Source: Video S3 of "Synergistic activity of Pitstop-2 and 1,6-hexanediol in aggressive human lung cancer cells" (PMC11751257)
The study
The authors treat human A549 non-small cell lung cancer lines with 1,6-hexanediol and Pitstop-2 (an inhibitor of clathrin-mediated endocytosis), alone or combined, and test viability and motility; they also test safety in C. elegans.

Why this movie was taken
It belongs to a set comparing untreated and drug-treated cells. A549_3R, a highly metastatic A549 line, lies on a 2D collagen matrix. Cells had 30 min in 30 µM Pitstop-2 (if S4, also 1% 1,6-hexanediol); the drug was then removed and filming followed at 37 °C. Greyscale transmitted light, no fluorescent marker, single field. The paper states 10 h at 600 s intervals, but the file has 121 frames, so the true interval is uncertain (5 min if it spans 10 h). No printed clock or scale bar.

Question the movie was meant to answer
How do the cells move, and what shapes do they take, during the hours after a short drug exposure?

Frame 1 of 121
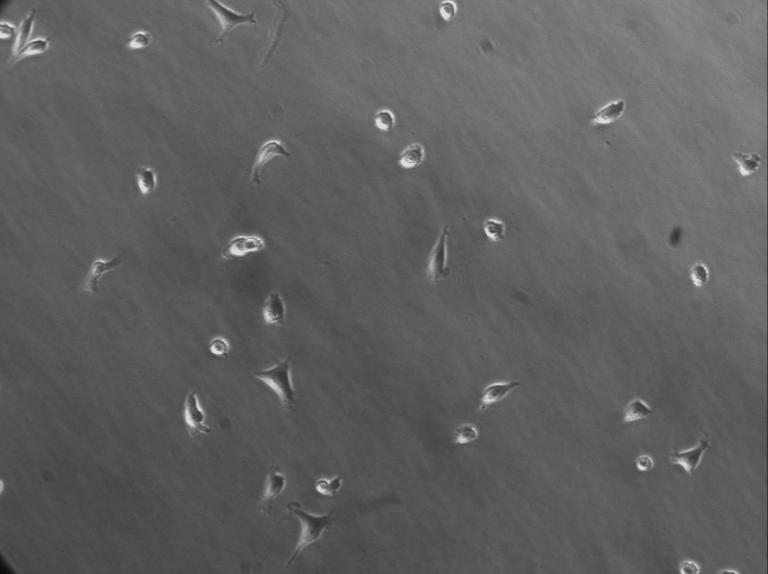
These A549_3R cells are highly metastatic lung cancer cells crawling singly over collagen. Such a cell normally pushes out an actin-driven front, grips collagen through integrins, pulls its body forward by actomyosin contraction and releases its rear. Clathrin-coated pits help by taking integrins and growth-factor receptors off the surface for recycling or degradation, so adhesions can turn over and signalling stays polarised. Pitstop-2 was designed to block the clathrin terminal domain, but other work finds that it also blocks clathrin-independent uptake (PMC3448704) and reversibly inactivates Rac1, the switch behind lamellipodia (PMC10354767). The drug, most likely Pitstop-2 alone because the file order makes this the third of four films, is already washed out, so the film probes how shape and movement proceed after a short exposure.

The population starts sparse and very mixed, with few cell-cell contacts. Some cells are spread and under tension: the three-cornered cell in the close-up has concave edges drawn between anchored tips, and others are spindles with a tapered process, probably a leading protrusion or unreleased tail. Many others are compact and refract strongly at their rims, which means they are thick and poorly spread. They could be incompletely attached, retracted by treatment, preparing to divide or dying; one frame cannot separate these. Nor can it show motility, or assign the rounding to the drug without the untreated movie.

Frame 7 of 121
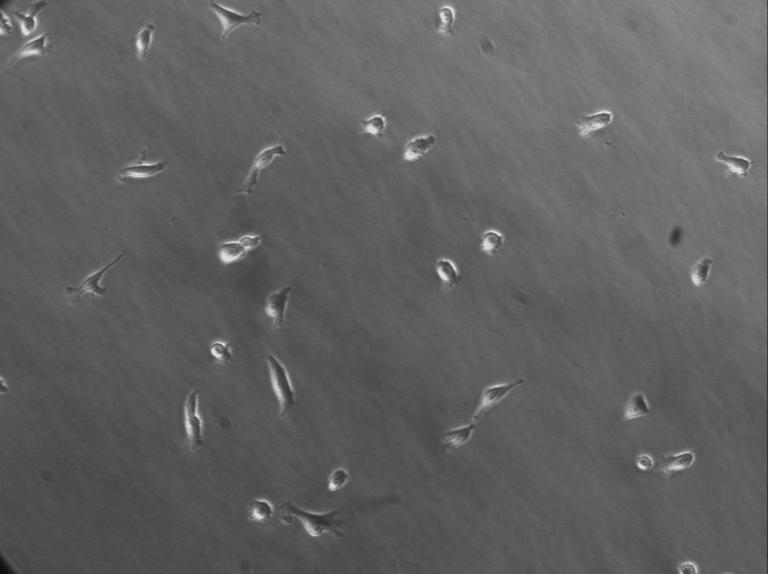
The cells are actively remodelling their grip on collagen, so a short drug exposure has not frozen the machinery for adhesion and contraction. The three-cornered cell gradually gives up one side tip and narrows into a spindle, as expected if adhesions there let go and actomyosin tension pulls that corner in while the other ends hold. A nearby spindle withdraws its long process and becomes compact, and the large spread cell near the bottom loses its tail while broadening elsewhere.

Other cells go the opposite way: several compact ones elongate, and one sends a process to meet its neighbour's tip. Rounding is therefore at least partly reversible, which argues against death as the general explanation for the compact cells. Because spreading and retraction run side by side, this is not a uniform recovery. Most cells shift by only about a body length or less, so shape changes outpace travel. Whether residual endocytic inhibition limits migration cannot be judged without the control.

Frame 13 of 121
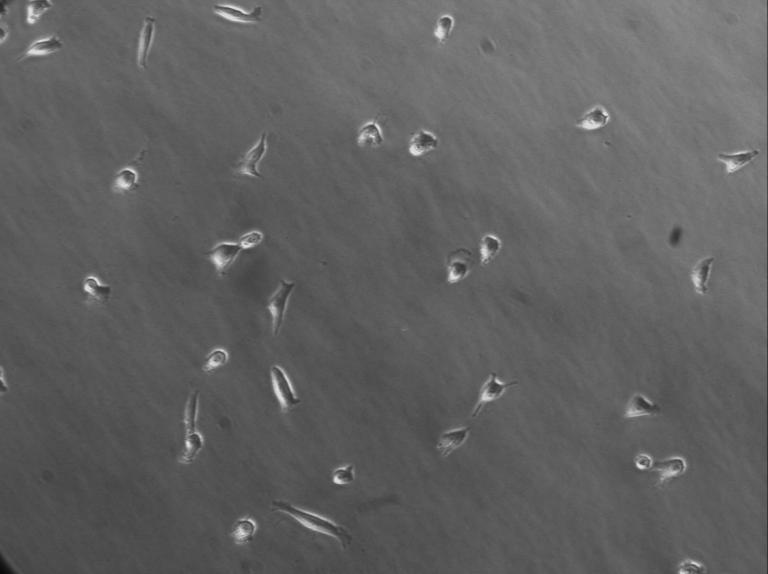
The cells keep switching between spread and compact forms, with retraction and protrusion under separate local control. At the left, a cell with a long process shortens it over several frames and ends compact. The spindle above it collapses toward one end between frames 11 and 13, as expected when actomyosin contraction outpaces adhesion. A thin strand beside it does not come from this collapse: it already stood off the cell's flank by frame 5 and stays in place as the body draws away, so it is probably residue or retraction fibre from an earlier shift. The central spindle loses its tapered tip mostly in the last frame, suggesting abrupt release of a tensioned adhesion.

Meanwhile a compact cell near the centre pushes out a broad, thin fan, probably a lamellipodium driven by branched actin, so some cells can still form a polarised front. The large lower cell trades its branched ends for one long axis. The two cells that touched tip to tip separate, so that contact was transient. Net travel remains modest; without the control, this cannot be credited to the drug.

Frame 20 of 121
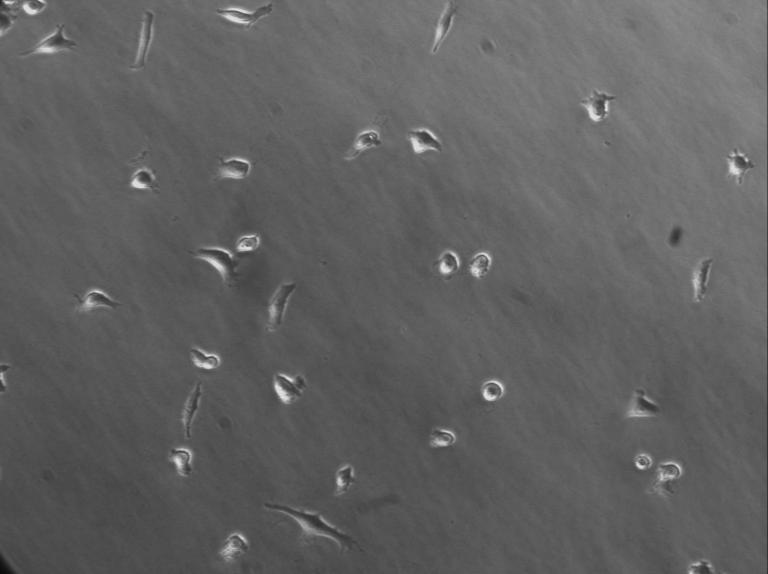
The cells still exchange spread and compact states without settling on a direction. The branched cell at right centre briefly links to its lower neighbour again, then within about three frames withdraws its processes and becomes a sphere that persists, while the neighbour also contracts. Loss of adhesion under actomyosin tension or mitotic rounding would both fit; respreading or a split would tell them apart.

The fan-bearing cell keeps its lamellipodium until about frame 15, loses it as it touches its neighbour near frames 16 to 17, then the two draw apart as compact cells. This resembles contact repulsion, but one encounter is weak evidence. Meanwhile a compact cell near the top extends into a spindle and another at the left spreads into a crescent, so adhesion and protrusion remain available. Two cells near the right side acquire several short spikes, either competing protrusions or retraction fibres, suggesting weak polarity.

The spindle and compact cell at lower left separate without prior rounding, so they were probably touching neighbours, not daughters.

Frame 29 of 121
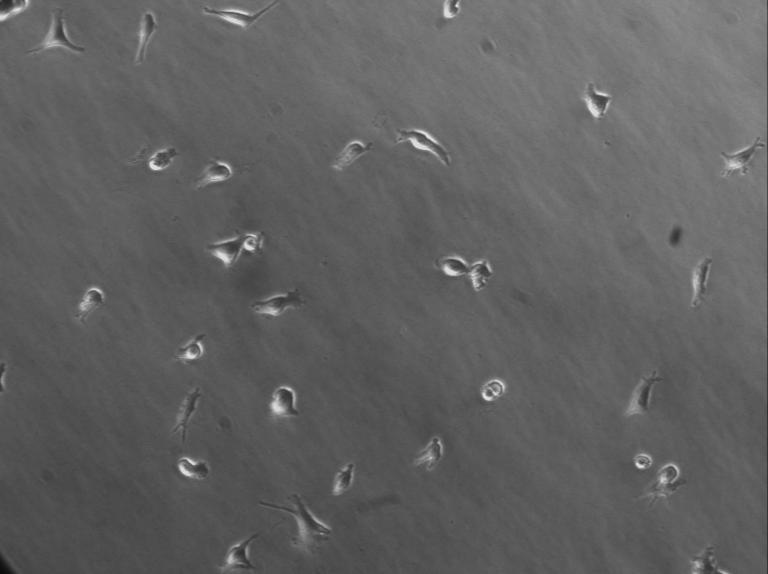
The sphere at right centre starts to cleave, so at least one cell can pass through mitosis into cytokinesis after the exposure. It stays round through frame 23, then at frame 24 is already pinched across its middle with a bubbling surface, as expected when an actomyosin ring constricts after chromosome separation. This favours mitotic rounding over simple detachment in the earlier note. Two sharply cleft lobes persist through about frame 27, but by frame 29 the cleft is shallower and the lobes overlap, so separation is not yet secure. Its former neighbour re-extends.

Other cells change their axis. The spindle left of centre extends a new arm to one side, becomes three-cornered, then gives up its old lower end and realigns, so polarity probably shifts as new adhesions hold and old ones release. The large lower cell likewise sprouts a new upward branch while its lower end shortens. The top spindle collapses between frames 21 and 22.

The central pair weakens the contact-repulsion idea: the left cell elongates back to its neighbour, then shortens while still touching. Reorientation still exceeds net travel in most cells.

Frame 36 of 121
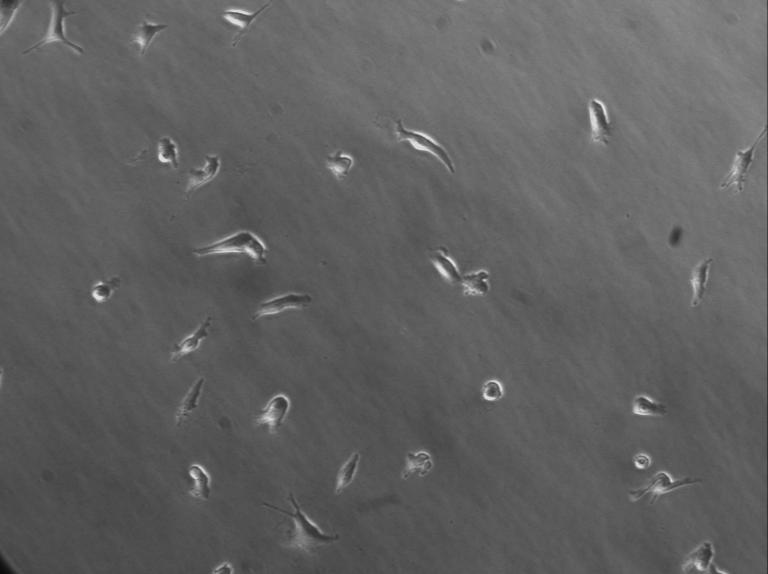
The sphere at right centre fails to complete its division: the cleft that formed in a single frame now fades steadily, and the two lobes draw back into one round outline by about frames 34 to 35. Regression of a cleavage furrow fits best, because the cell had been round and then pinched sharply across its middle; one daughter sliding over the other is possible, and a mere surface fold is unlikely. Such a cell would probably keep two nuclei, which unlabelled frames cannot show. In mouse fibroblasts, loss of the clathrin adaptor epsin impairs cytokinesis and gives multinucleate cells (PMC4161027), but one failure cannot be tied to the drug.

Elsewhere, adhesion and contraction still trade places within a few frames. The spread cell at right collapses into its lower end after frame 31, while the cell below it sends out long opposing arms. The far-left cell rounds by frame 33, then pushes out a short process. The spiky cell at the right edge consolidates into one long upward extension, so competing protrusions can resolve into an axis.

In the central pair, the left cell lets go abruptly at frame 34, then reaches back by frame 36, which makes lasting contact repulsion less likely. One lower cell retracts into a lobed, possibly blebbing body; respreading would argue against death.

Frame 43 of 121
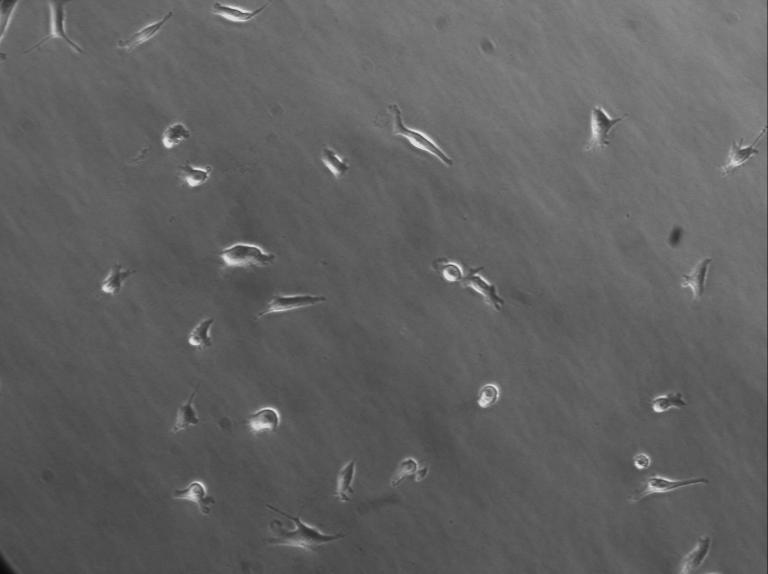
The cells go on trading adhesion for contraction, and the lobed lower cell now extends a process while keeping a rounded lobe at its side, which argues against death for that cell. In the central pair, the left cell rounds by frame 38 while its compact partner elongates away into a spindle, yet they remain in contact. The rounded cell is not idle: a thin skirt appears on the partner's side, passes beneath and reaches the far upper side by frame 43. A lamellipodium moving round the rim fits, so transient loss of grip is likelier than mitosis.

Left of centre, one of two overlapping neighbours draws in its long tail, mostly between frames 38 and 41, as the opposite end advances only slightly. Rear release therefore moves the centre more than protrusion does, probably through actomyosin contraction. The spiky cell at the top becomes a spindle, and the upper right cell grows a side process, so new axes still form.

The cell whose furrow regressed stays round to about frame 39, then bulges out on one side as a single body. It is beginning to change shape as one cell, which supports failed cytokinesis over two separate daughters.

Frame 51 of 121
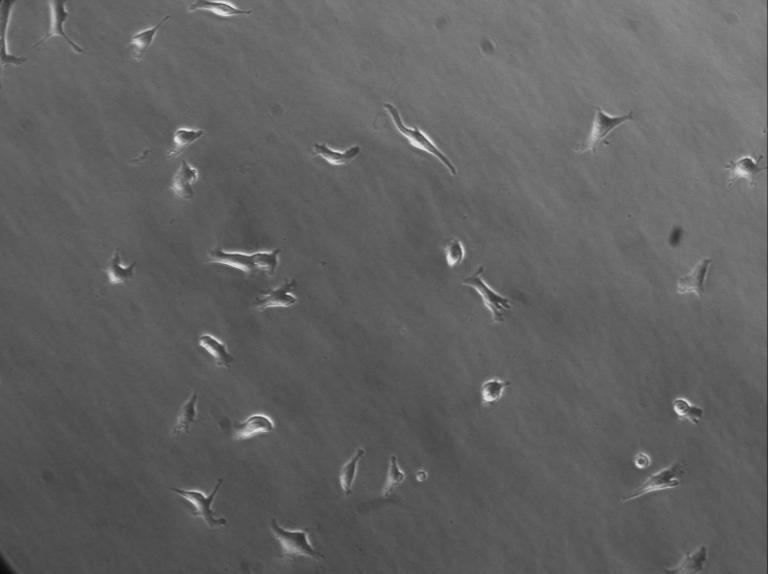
The cells keep building and dismantling adhesions locally, and one now appears to shed part of itself. The lower cell's rounded lobe narrows away and is a free, small sphere by frame 48, while the parent draws into a tapered, attached shape. Contraction may have pinched off a large bleb or cytoplasmic fragment; a small dying cell stuck to its side would look similar. The parent's continued remodelling still argues against its own death.

Protrusion and retraction remain unlinked between neighbours. The lower-left cell spreads from a rounded body into three arms, and the overlapping pair left of centre lengthens, while the spindle beneath that pair loses its long tip mostly between frames 48 and 50, a fast recoil that fits adhesion release under tension. The right-edge cell reverts from one long extension to several spikes, so its axis did not last.

The central pair parts. Its rounded member carries its thin skirt on over the top to the near side, then reverses near frame 46, so the travelling edge has no fixed direction. The cell that failed to divide gains short projections by frames 50 to 51 and still has one outline, so it is respreading as a single cell.

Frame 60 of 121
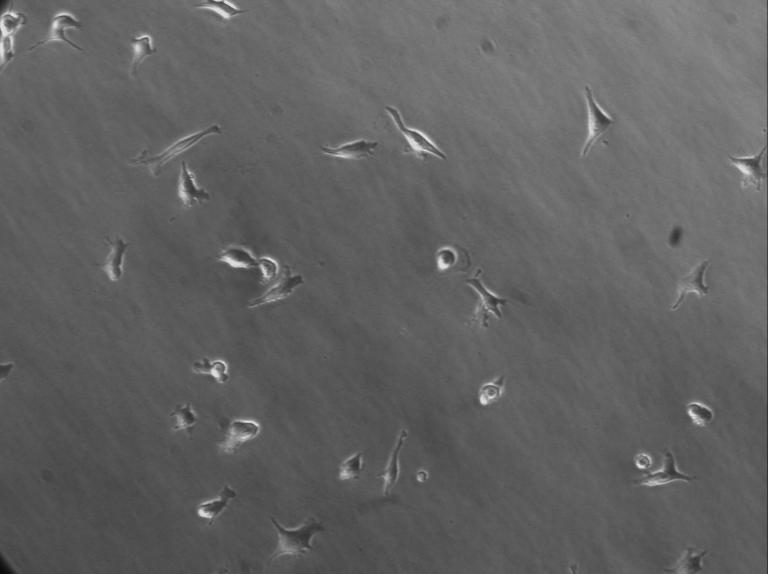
The cells still turn adhesion over one by one, and the contrast in tempo continues: spreading takes many frames, collapse only one or two. A compact cell at upper left draws out steadily into a long spindle, whereas the three-armed cell at lower left is already compact by frame 53 and pushes out only a blunt process later. Building adhesions probably needs sustained actin growth, while release lets stored actomyosin tension act at once.

The lower parent cell lengthens into a spindle while its former lobe stays small, round and inert, which fits a shed fragment, though a small dead cell is not excluded. The rounded member of the former central pair passes its thin skirt from one side, beneath the body, to the other by frame 60, opposite to its earlier direction. That continuous path supports a travelling lamellipodium over separate blebs.

The overlapping pair left of centre shortens and slides apart until its two bodies touch only at their ends; they have been neighbours since the start, so this is not a division. The cell that failed to divide flattens into a short spindle by frame 53, then draws back to a rounded body with one process by frame 60: it can still adhere and contract as a single cell.

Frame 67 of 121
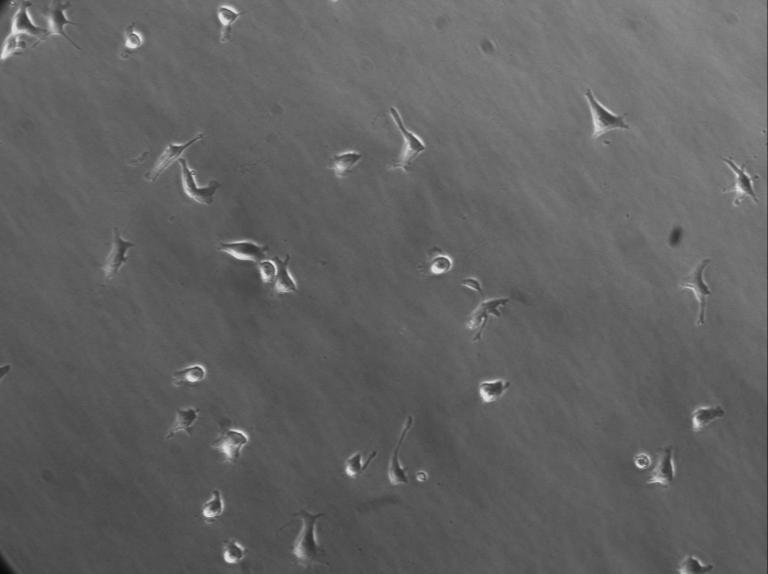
The cells keep redrawing their axes, and one nearly severs its own arm. The branched cell right of centre carries its upper arm until about frame 65. By frame 66 the base of that arm has thinned, and by frame 67 its tip is a small crescent standing apart from the contracted body. A fine thread still runs from the crescent toward the cell, so tension has probably drained cytoplasm out of the neck while the tip stayed anchored, rather than cutting it off.

Left of centre, the spread cell beside the touching pair collapses by frame 62, then respreads roughly crosswise to its old axis by frame 65. Losing its grip therefore resets polarity without stopping protrusion, and here recovery is quick, so respreading is not always slow. The upper-left spindle holds by one tail to an old patch of residue on the collagen, branches beside it, then lets go between frames 64 and 65. The patch was there long before, so this release leaves nothing obvious behind.

The skirted round cell spreads obliquely at frame 65, then becomes compact with its skirt on the opposite side, favouring a relocating lamellipodium over a bleb. The earlier shed lobe remains inert.

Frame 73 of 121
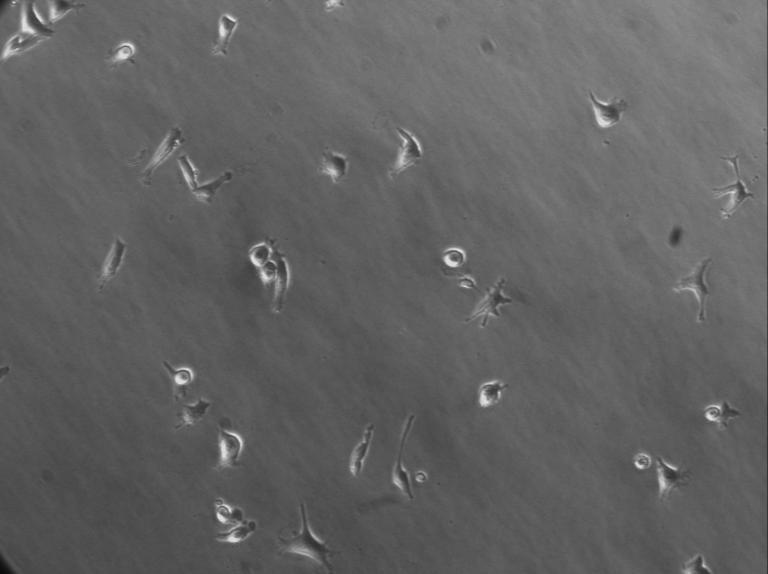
The cells still reset their axes one by one, even when touching. In the cluster left of centre, the upper spindle shortens steadily from frame 69 into a rounded body, while the cell on the far side stretches into a long spindle and the middle one stays round. Contact therefore does not impose a common state; each cell probably sets its own balance of contraction and adhesion.

The large lower cell's two upper corners give way to one long process from about frame 70, and a nearby compact cell draws its side process into line and elongates, both consistent with competing protrusions resolving into one axis. By contrast, the upper right cell contracts abruptly into a rounded base at frame 73.

The branched cell reforms several spikes, and a fine thread still joins it to its compact tip, which stays in place. The tip is thus probably an anchored end, not a lost fragment. The skirted round cell sends its thin edge over the top at frame 69, down the near side at 71 and beneath by 73, now clockwise as filmed, so protrusion keeps moving round the rim. At lower left, a cell becomes lobed, probably blebbing, as its neighbour extends and meets it.

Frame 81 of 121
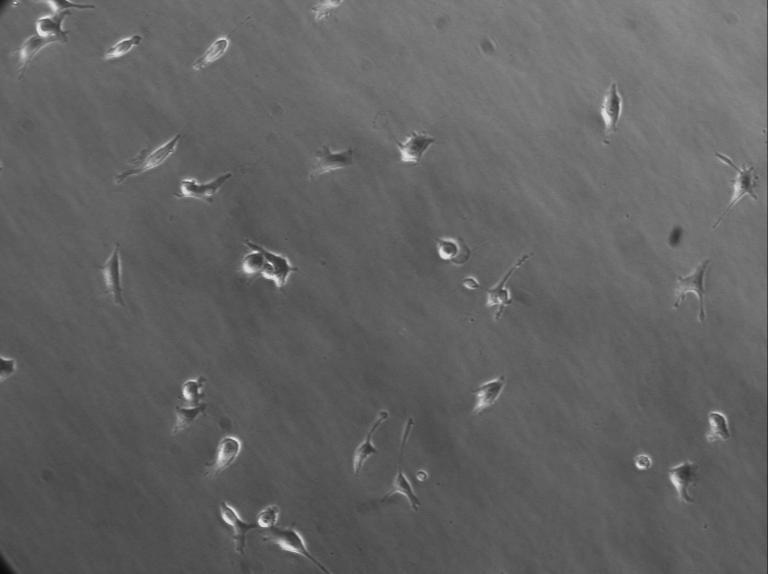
The cells keep converting stored tension into sudden shape changes. In the cluster left of centre, the far-side spindle holds its long tail through frame 78, then draws it in by frame 80 and becomes an angular body against its rounded neighbours. This fits delayed adhesion release followed by actomyosin recoil.

The skirted round cell keeps protruding without advancing: its thin edge travels from beneath at frame 73, up the far side, over the top and down again to the near side by frame 81, completing about one lap in nine frames. A lamellipodium handed along the rim would explain protrusion with no net step.

At lower left, the lobed cell elongates and retains attached processes, arguing against death. The large cell beside it loses its tall process by frame 76 and realigns toward the pair; the middle cell then rounds between them by frame 80. Contact again fails to impose one shape.

The branched cell consolidates its spikes into a long arm over a rounded base, while its thread-linked tip remains compact and nearly stationary. The upper right cell stays contracted through frame 78, then becomes a spindle by about frame 80, so extension after contraction can also be quick. One of the paired lower spindles adds a basal branch without losing its long process, probably a competing protrusion.

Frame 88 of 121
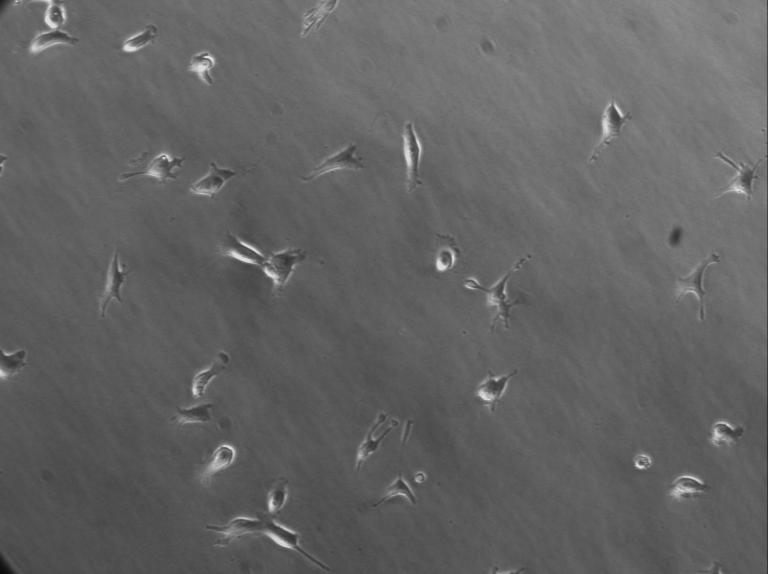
The cells now show why a broken-looking arm need not be lost. In the right-hand lower spindle, the long arm thins by frame 82 to a thread below a persistent distal bar, as though contraction drew cytoplasm back while the tip stayed anchored. Its basal branch lengthens, probably taking over the load. In the branched cell the reverse happens: the thread to its compact tip thickens from about frame 85 and is a solid arm by frame 88, so cytoplasm can flow back along a surviving tether.

The left-hand lower spindle gradually grows a second arm beside the first, so two protrusions can coexist. The skirted round cell's thin edge moves from the near side, beneath, up the far side and over the top by frames 87 to 88, a second lap in the same direction and at the same pace. A travelling lamellipodium fits, although circulating blebs occur in other cells.

Rounding remains reversible: the round cell left of centre elongates outward while still touching its neighbour, and the compact lower-left cell extends and parts from its partner by frame 88. The cell that failed to divide briefly shows a small round lobe at one end, then merges it again by frame 88.

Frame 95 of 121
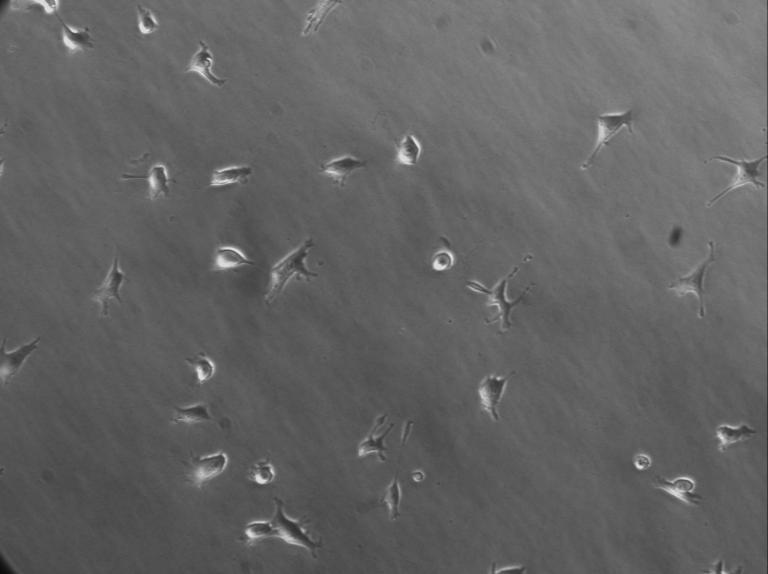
The skirted round cell protrudes without lasting polarity: its thin edge again travels from above, around the near side and underneath, then up the far side, and is above again by about frame 95, while the body barely moves. This is the third successive lap in one direction, each of the earlier ones taking about nine frames (45 min at 5 min per frame). Such regularity fits an actin wave driving a lamellipodium round the rim; circulating blebs are less likely because the edge is thin and flat.

In the cluster left of centre, the outer cell rounds as its link to its neighbours thins to a strand, no longer visible as a bridge by frame 95. The other two cells, still overlapping, spread together into one long, many-armed outline, so parting probably combines contraction on one side with new adhesion on the other.

The right-hand lower spindle withdraws its basal branches by about frame 91, then aligns beneath the thread to its stationary distal bar. That weakens my suggestion that the branch took over the load.

At lower left, the middle cell breaks contact and becomes round with a ruffled or blebbing edge, while the pair below draws in its long processes.

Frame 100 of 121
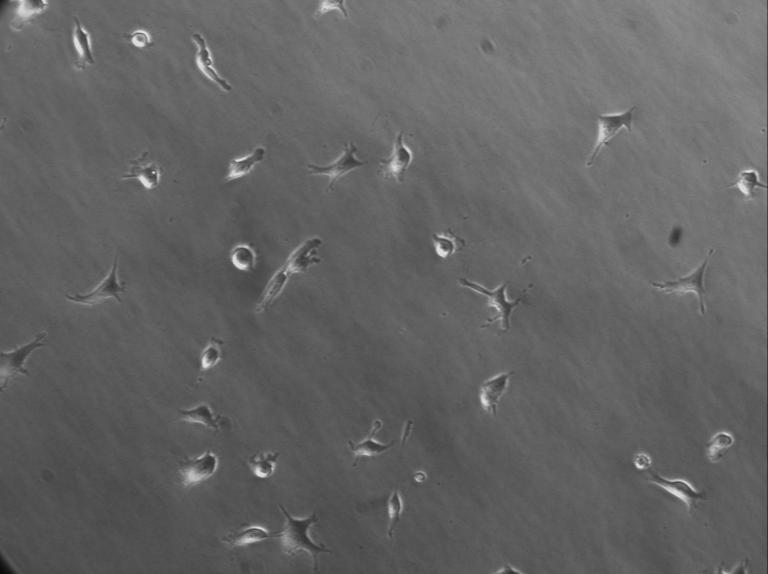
The cells still contract and spread independently, and the cluster left of centre now makes this clearest. Its outer cell pulls in the last of its tail and is a smooth sphere by about frame 98, consistent with either lost grip or mitotic rounding. Meanwhile the two overlapping cells beside it lengthen and slide along each other until only a narrow waist joins them; they were already two cells in the earlier cluster, so this is not a division.

The branched right-centre cell redistributes itself between arms. The arm to its anchored tip thickens into one continuous process that runs through the old tip by frames 100, while its other upper arm shrinks and leaves a few small beads behind. An anchored tip can thus be refilled, whereas a thinning arm can fragment.

The right-edge cell collapses its long arms around frames 98 to 99, another fast recoil. Conversely, the lobed cell at lower right flattens into a spindle, so cortical rounding remains reversible. The skirted round cell shifts slightly toward its latest edge and becomes spiky, probably its first brief polarised step after circling.

